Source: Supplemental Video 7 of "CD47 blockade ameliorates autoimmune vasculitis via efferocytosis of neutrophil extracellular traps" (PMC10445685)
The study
The authors study ANCA-associated vasculitis, using patient kidney biopsies, cultured human cells and a mouse model. They test whether the surface protein CD47 affects efferocytosis, the uptake of dead or injured cells by macrophages.

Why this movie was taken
Videos 7-10 are the endothelial part of the uptake assay. HUEhT cells (a human umbilical vein endothelial line) are labelled with CMFDA (green); human monocyte-derived macrophages, M1-activated, are labelled with PKH26 (red). Detached HUEhT were added to macrophages at about one to one. Conditions in the set include nonstimulated HUEhT, HUEhT made necrotic with 500 µM hydrogen peroxide, and necrotic HUEhT pretreated with control or anti-CD47 antibody. The condition here is not stated; by order it is probably nonstimulated HUEhT, but this is unsure. Single panel, fluorescence, one image every 7 min from the start of coculture; printed clock 0:00:00 to 1:03:00 (h:min:s). No scale bar given.

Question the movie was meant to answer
Do the red macrophages take up green endothelial cells during this hour, and if so how many and when?

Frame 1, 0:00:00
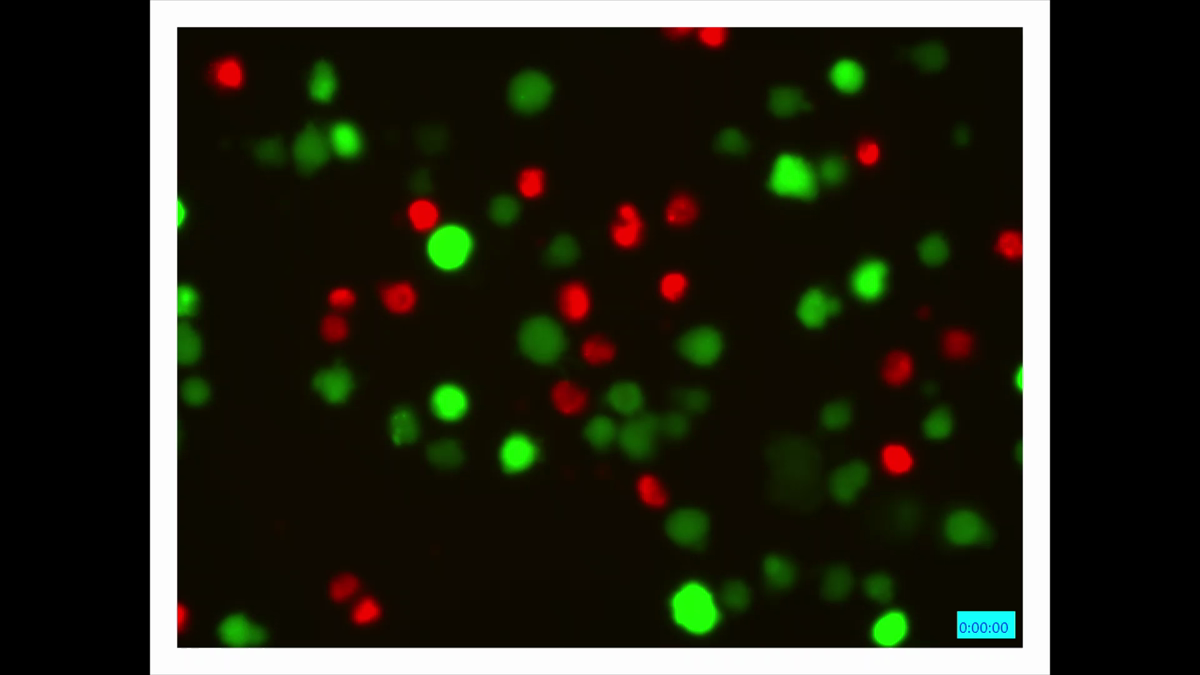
Macrophages clear dying cells by efferocytosis: they sense "eat-me" signals such as exposed phosphatidylserine, extend an actin-driven cup around the target and seal it into a phagosome. Healthy cells oppose this with CD47, which engages SIRPα on the macrophage and, in other systems, recruits SHP phosphatases that restrain the engulfment machinery. The full set of movies asks whether endothelial cells use this brake, and whether blocking CD47 releases it; this one is probably the nonstimulated baseline.

At the start of coculture, the two populations are still almost entirely separate. The detached HUEhT cells are rounded, some with small protrusions, and their retained CMFDA suggests largely intact membranes, though it cannot prove viability. Their brightness varies widely, probably through uneven loading and focal depth. The PKH26-labelled macrophages are compact, with no obvious spreading or phagocytic cups, and are outnumbered roughly two to one in this field. Most are smaller than the endothelial cells, so swallowing one whole would demand extensive membrane; nibbling fragments is another possibility.

One macrophage abuts a very bright HUEhT cell, but their signals remain side by side. I see no CMFDA inside a PKH26-labelled outline, so uptake starts at an apparent zero. Contact alone will not count as engulfment.

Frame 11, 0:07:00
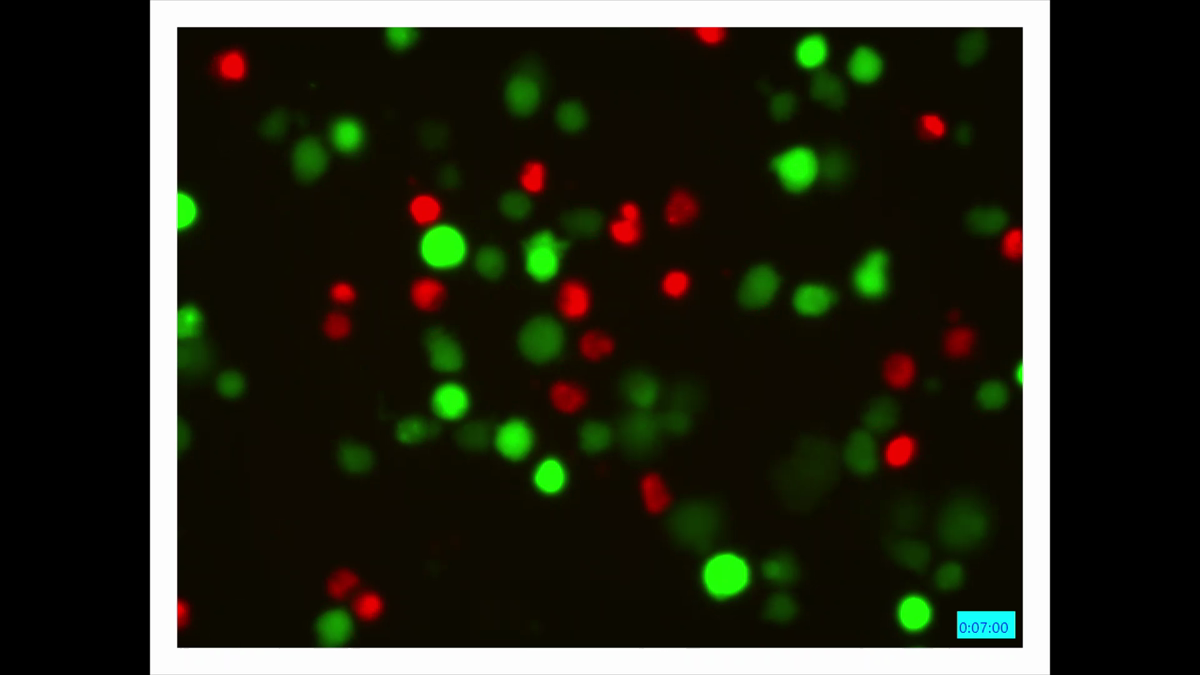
Some endothelial cells are beginning to settle and flatten, while the macrophages mostly hold their ground. At least two HUEhT cells near the lower macrophages widened by about a quarter almost in place as their peak brightness halved, yet each kept its total CMFDA to within about 10%. Conserved dye argues against leakage from dying cells and fits a rounded cell spreading on the dish; a change of focus is less likely with neighbours still sharp. About a third of HUEhT cells held position. Others shifted by up to a cell diameter or more, or entered the field, probably by settling and fluid drift.

Nearly all PKH26-labelled cells stay within a fraction of a cell width of where they began, as expected of adherent phagocytes. One macrophage was displaced more than two cell widths and was probably weakly attached. Another moved almost one cell width toward the very bright HUEhT cell, closing most of the space between them, by crawling or drift.

The very bright cell remains beside its first macrophage without visible wrapping, and no macrophage extends a clear cup. Uptake remains at an apparent zero.

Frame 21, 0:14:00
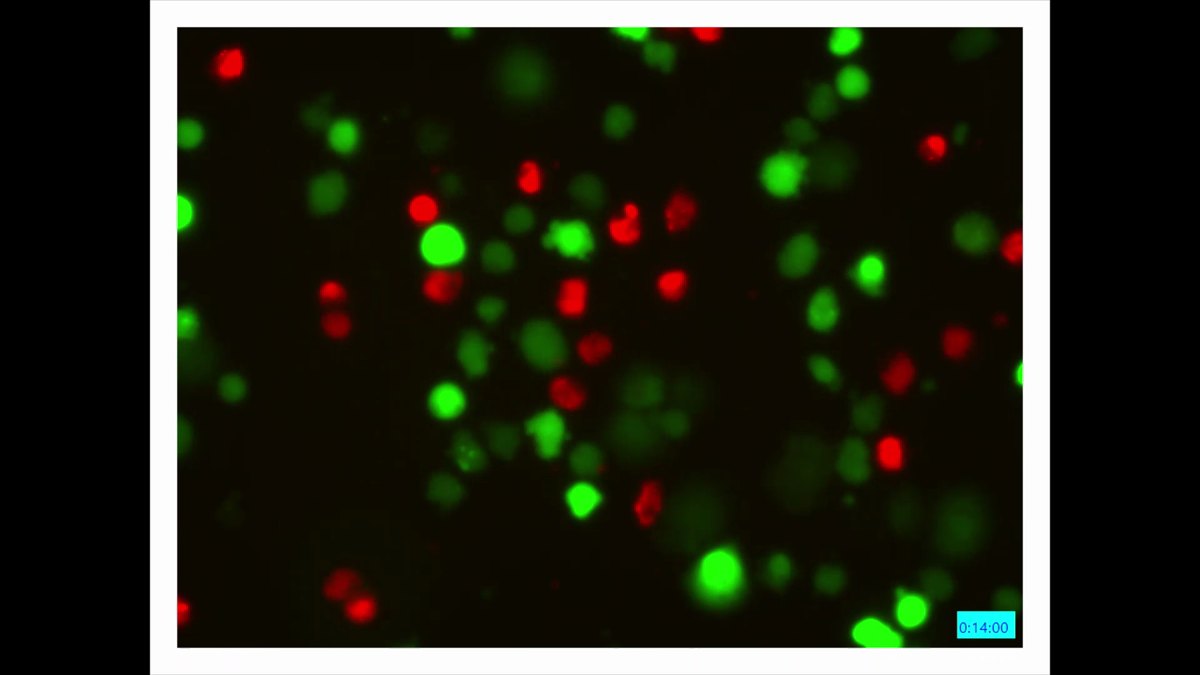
One macrophage has probably crawled up to the very bright HUEhT cell. After its larger step in the first interval it moved another half cell width the same way and now touches the target, while most neighbouring macrophages stayed put. Two steps in one direction fit actin-driven movement better than drift, but cannot show chemotaxis. The HUEhT cell is flanked on two sides, but it stays round and its CMFDA stays outside both PKH26 outlines: contact without a visible cup.

More endothelial cells are spreading. The two flattening cells are now about 60% wider than at the start with their total CMFDA still nearly unchanged, and cells in the cluster below the central macrophages broaden and dim in place. Other HUEhT cells have lobed or angular outlines, most clearly two bright ones near the central macrophages. In fibroblasts, non-apoptotic blebbing is the usual first phase of spreading (PMC2581916), so these lobes probably belong to the same process; injury could look similar.

Faint PKH26 specks lie beside or over a couple of HUEhT cells. These are probably macrophage-derived membrane or dye particles, and they are not evidence of uptake. The count remains zero.

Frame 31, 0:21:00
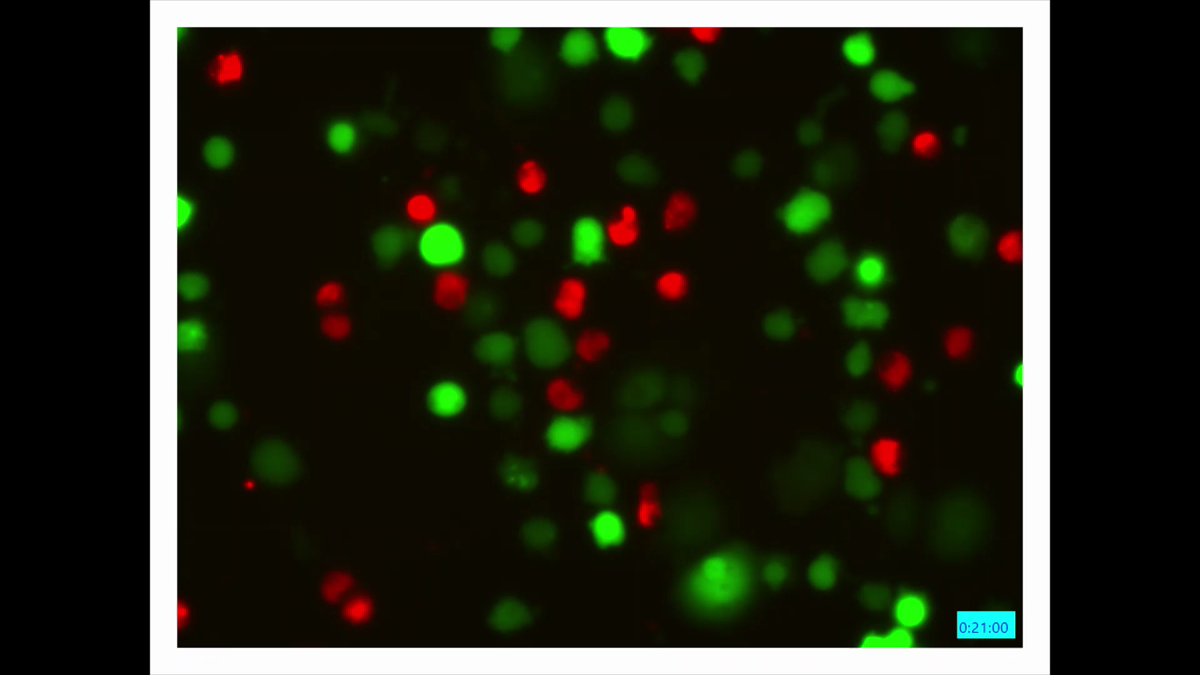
Spreading has reached more endothelial cells. The large bright HUEhT cell at the lower edge of the group, compact until now, has widened, lost central brightness and gained a broad rim while staying in place. A smaller HUEhT cell beside the second phagocyte has also broadened and dimmed. With most of their total CMFDA kept, both probably flattened onto the dish rather than leaked, though swelling cannot be excluded. The two strongly lobed HUEhT cells have drawn in most of their protrusions. In other cells, bleb retraction requires rebuilding an actin cortex and contracting it with myosin, which would favour living cells over advancing necrosis; tumbling could also contribute.

About a third of HUEhT cells, including the very bright one, hold position; several others still drift in a shared direction past nearly stationary macrophages. Sustained contact has not become engulfment: the first macrophage remains beside the bright cell, while the second has slid about a third of its width along the target without wrapping it. One formerly lobed cell now lies closer to another macrophage, but its CMFDA stays outside the PKH26 outline. The count remains zero, consistent with restraint of engulfment or absent eat-me signals, but not evidence that CD47 is responsible.

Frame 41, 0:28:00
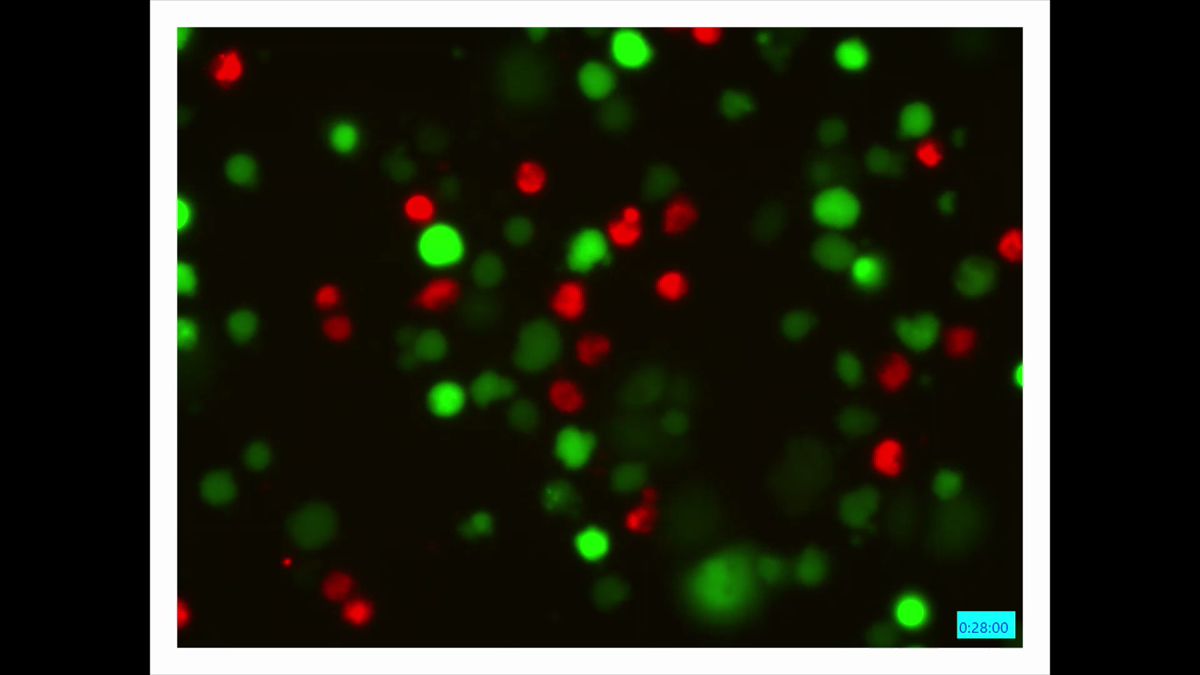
The macrophages are remodelling their outlines without capturing prey. The second phagocyte has stretched into an oblique shape and shifted back by almost half its width, opening a narrow space between it and the very bright HUEhT cell, probably by actin-driven crawling. The target stays round and unwrapped, and only its first macrophage still touches it. Another macrophage has a deeper notch in its outline, but with no CMFDA signal in the notch it does not qualify as a phagocytic cup. Two macrophages carry small PKH26-labelled knobs, perhaps blebs or small neighbouring bodies.

Some endothelial cells are still suspended. At one side, a free PKH26 speck travelled in nearly the same direction and distance as a nearby HUEhT cell, which strengthens the case for fluid drift. Others keep spreading: the large bright HUEhT cell has flattened further, wider and dimmer at its centre but with most of its CMFDA retained. One of the formerly lobed HUEhT cells bulges again, as expected if blebs form and retract repeatedly, though rotation remains possible. Nearby contacts show no CMFDA inside a macrophage: uptake is still zero.

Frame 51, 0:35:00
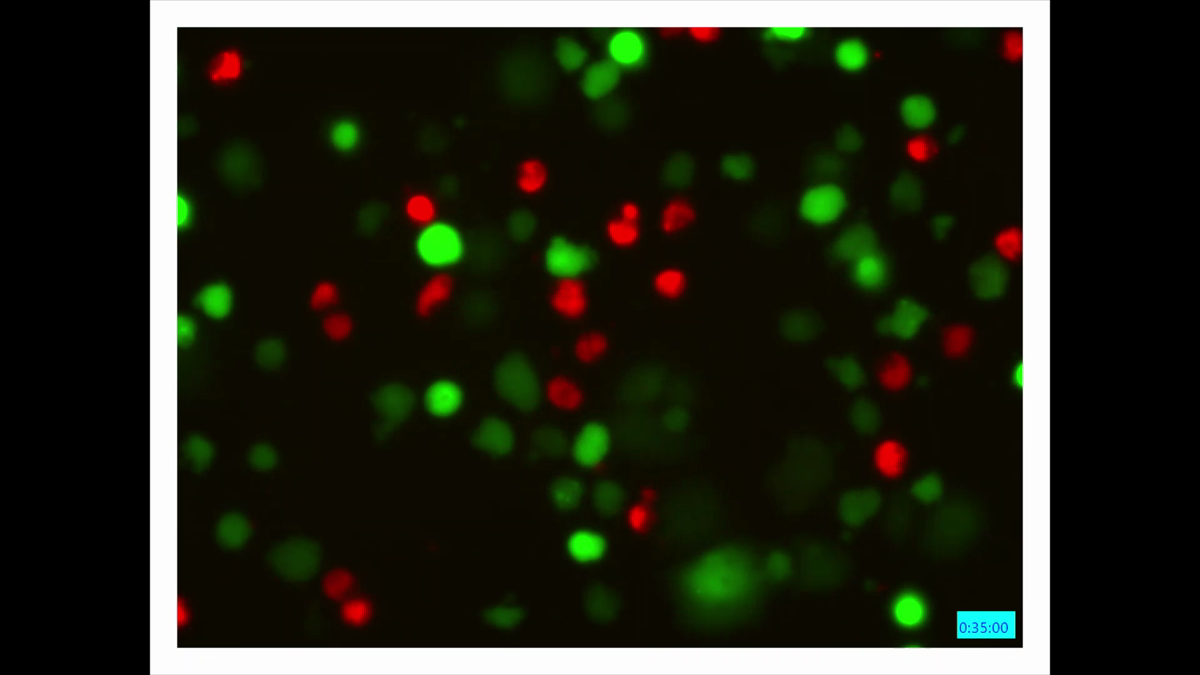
The macrophages keep reshaping, but the endothelial cells are still meeting them by drift rather than being captured. One lobed HUEhT cell has been carried against a central macrophage, its CMFDA directly abutting the PKH26 signal. The macrophage sends no arms around it, so this is a new contact, not uptake. The second phagocyte beside the very bright HUEhT cell is now a narrow, slightly curved body with its long axis turned further toward that cell. Probably actin-driven polarisation is at work, yet the target stays round and its signal separate.

The macrophage with the deep notch has largely filled it in without any CMFDA appearing inside, which favours transient membrane remodelling, or a change in viewing angle, over a closing phagocytic cup. The other formerly lobed HUEhT cell is now a smooth oval, again fitting reversible blebbing or rotation, while another has become angular with small protrusions. Uptake remains zero at 35 minutes.

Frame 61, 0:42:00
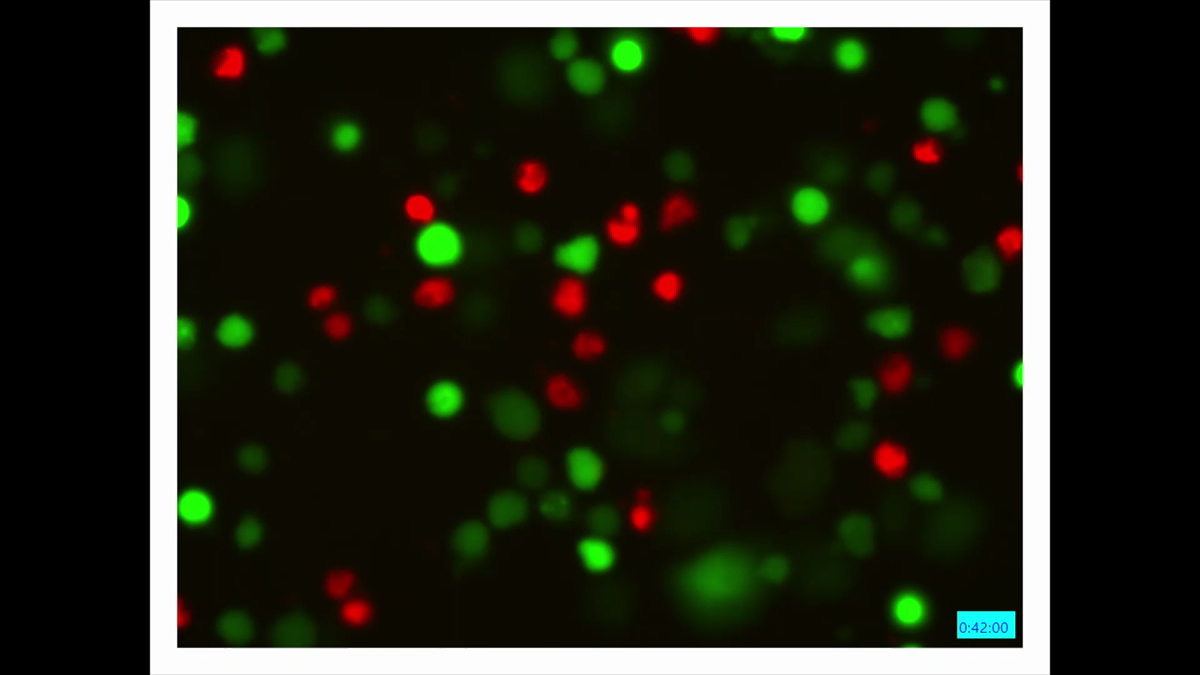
The second phagocyte near the very bright HUEhT cell has abandoned its elongated shape, contracting into a broad oval lying across its former axis. Its earlier stretching was therefore probably transient actin remodelling, not sustained polarisation toward prey. The bright target is still round and unwrapped.

The lobed HUEhT cell that had reached the central macrophage has become roughly triangular, and a narrow gap now separates the two signals. This contact ended without capture, as expected if phagocyte receptors never engaged enough ligand to anchor the target, though tumbling could also have separated them. Another HUEhT cell, angular with protrusions before, now has a smoother outline, again fitting reversible blebbing or rotation.

A dim HUEhT cell lodged between two bright ones has broadened in place and dimmed further, so spreading is still recruiting new cells. Fluid drift still carries others past macrophages that barely move; one appears to have travelled about four diameters, keeping a faint tail. I see no CMFDA inside a PKH26 outline, so uptake remains zero at 42 minutes.

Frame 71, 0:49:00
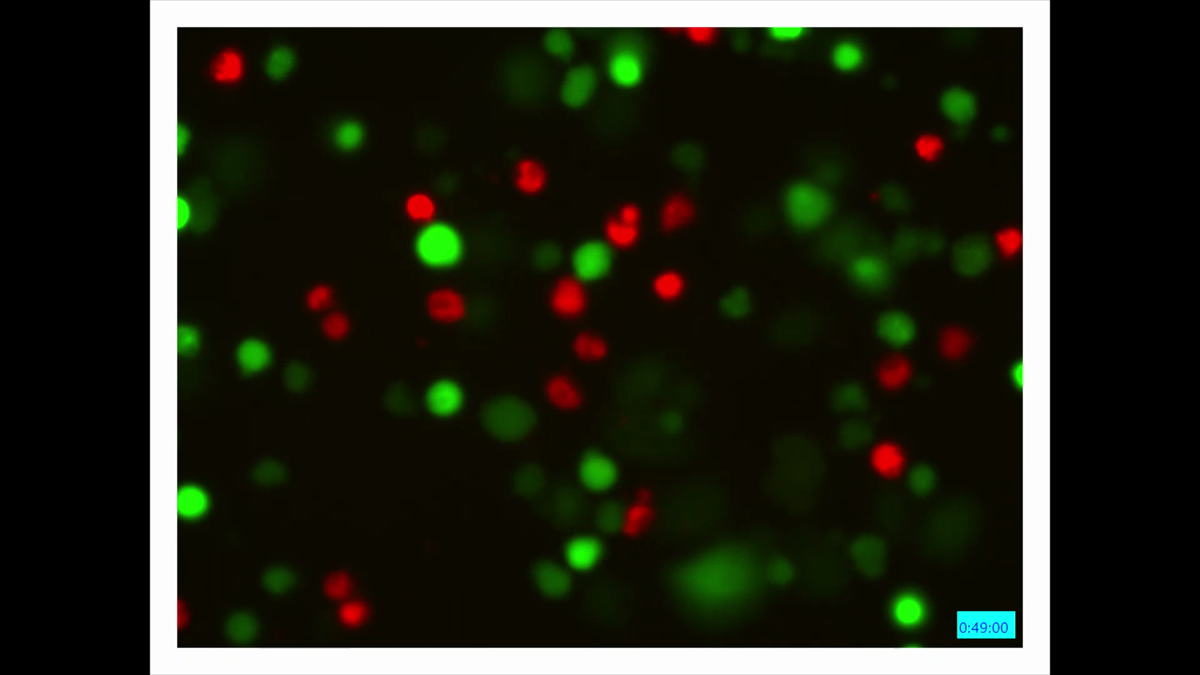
Endothelial cells are following two courses: some round up smoothly, while others flatten. The formerly triangular HUEhT cell near the central macrophages is now nearly spherical, and at least two other angular cells have rounded up too. In suspended cells, cortical tension restores this shape once blebs retract, so this again fits reversible blebbing, though tumbling could contribute. Elsewhere a bright, compact HUEhT cell has suddenly widened and lost about 40% of its central brightness, yet kept most of its total CMFDA, as expected if it has attached and begun to spread. The rounded cell lies between two central macrophages, close to both but unwrapped.

The second phagocyte has moved about half its width further from the very bright HUEhT cell and rounded, without capture. Its darker centre contains no CMFDA, so it is more likely the nucleus or a vacuole excluding PKH26 than a prey-filled phagosome. A small knobbed macrophage has stretched obliquely and now lies beside a dim HUEhT cell, partly because that cell drifted closer; their signals stay side by side. Uptake remains zero at 49 minutes.

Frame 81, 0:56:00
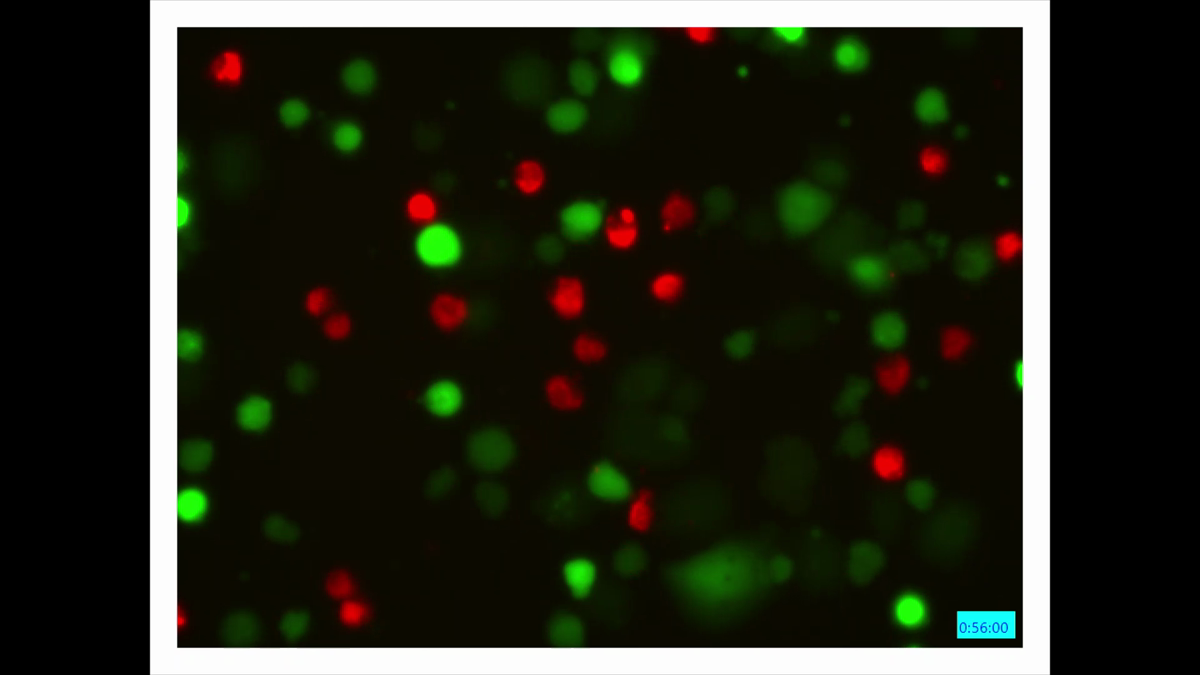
The macrophages are still reshaping themselves without taking prey. The small phagocyte that had stretched beside a dim HUEhT cell has shortened into a compact oval, and that neighbour is gone, so another close association ended without capture. A brighter HUEhT cell now lies next to this macrophage, still separate. In one central macrophage, faint membrane now reaches up around the PKH26-bright knob, which has kept its place, so a persistent bleb or a small attached body both remain possible.

The bright HUEhT cell that began to flatten last time is wider and dimmer again, still with most of its CMFDA, which strengthens the case for spreading. Other HUEhT cells still change outline: one bright cell now tapers at one end and others show small bumps. The rounded cell has left the gap between the central macrophages. A similar HUEhT cell lies just beyond, though in this drift it may be a different one.

Small CMFDA particles, probably blebs or debris, lie free of macrophages, and a PKH26 speck on one HUEhT cell is not engulfment. The very bright cell still touches its first macrophage unwrapped. Uptake remains zero at 56 minutes.

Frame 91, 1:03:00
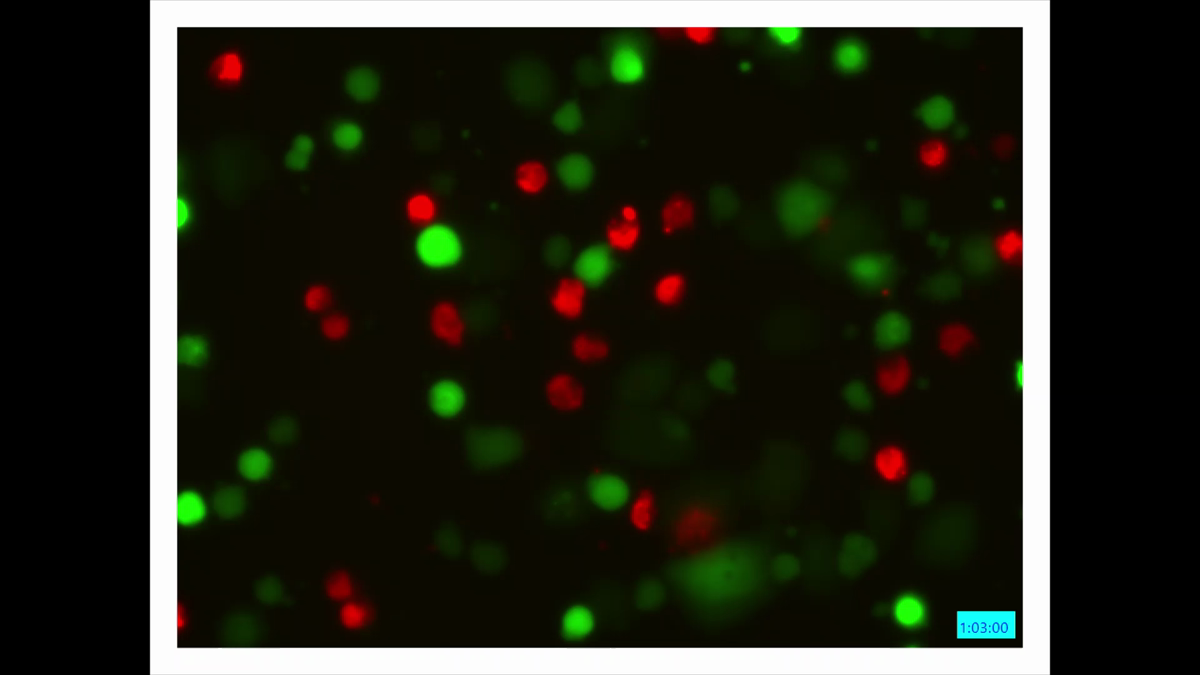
The hour ends with macrophages still in contact with endothelial cells without engulfing them. The very bright HUEhT cell has touched its first macrophage throughout and remains round and unwrapped, so brief contact cannot explain every failure. More likely this target shows too little eat-me signal, or its inhibitory signals, possibly CD47, hold the phagocyte back; a poorly responsive macrophage is another possibility. The second phagocyte has stretched and moved off again, and now lies about one macrophage width from that target, beside a dim, spread HUEhT cell whose CMFDA it has not taken in.

Most HUEhT cells bright enough to follow, about 20 of 33, now hold position, compared with about a third early on, so the population has largely settled. Another HUEhT cell now abuts a central macrophage, again without a cup. That macrophage's upper neighbour still carries its knob, as a separate body or a stable bulge would. A blurred PKH26-labelled cell has appeared beside the large, dim HUEhT cell, probably drifting in above the focal plane.

I count no convincing uptake in 63 minutes. That would suit a nonstimulated baseline, but only the companion conditions can test CD47's role.

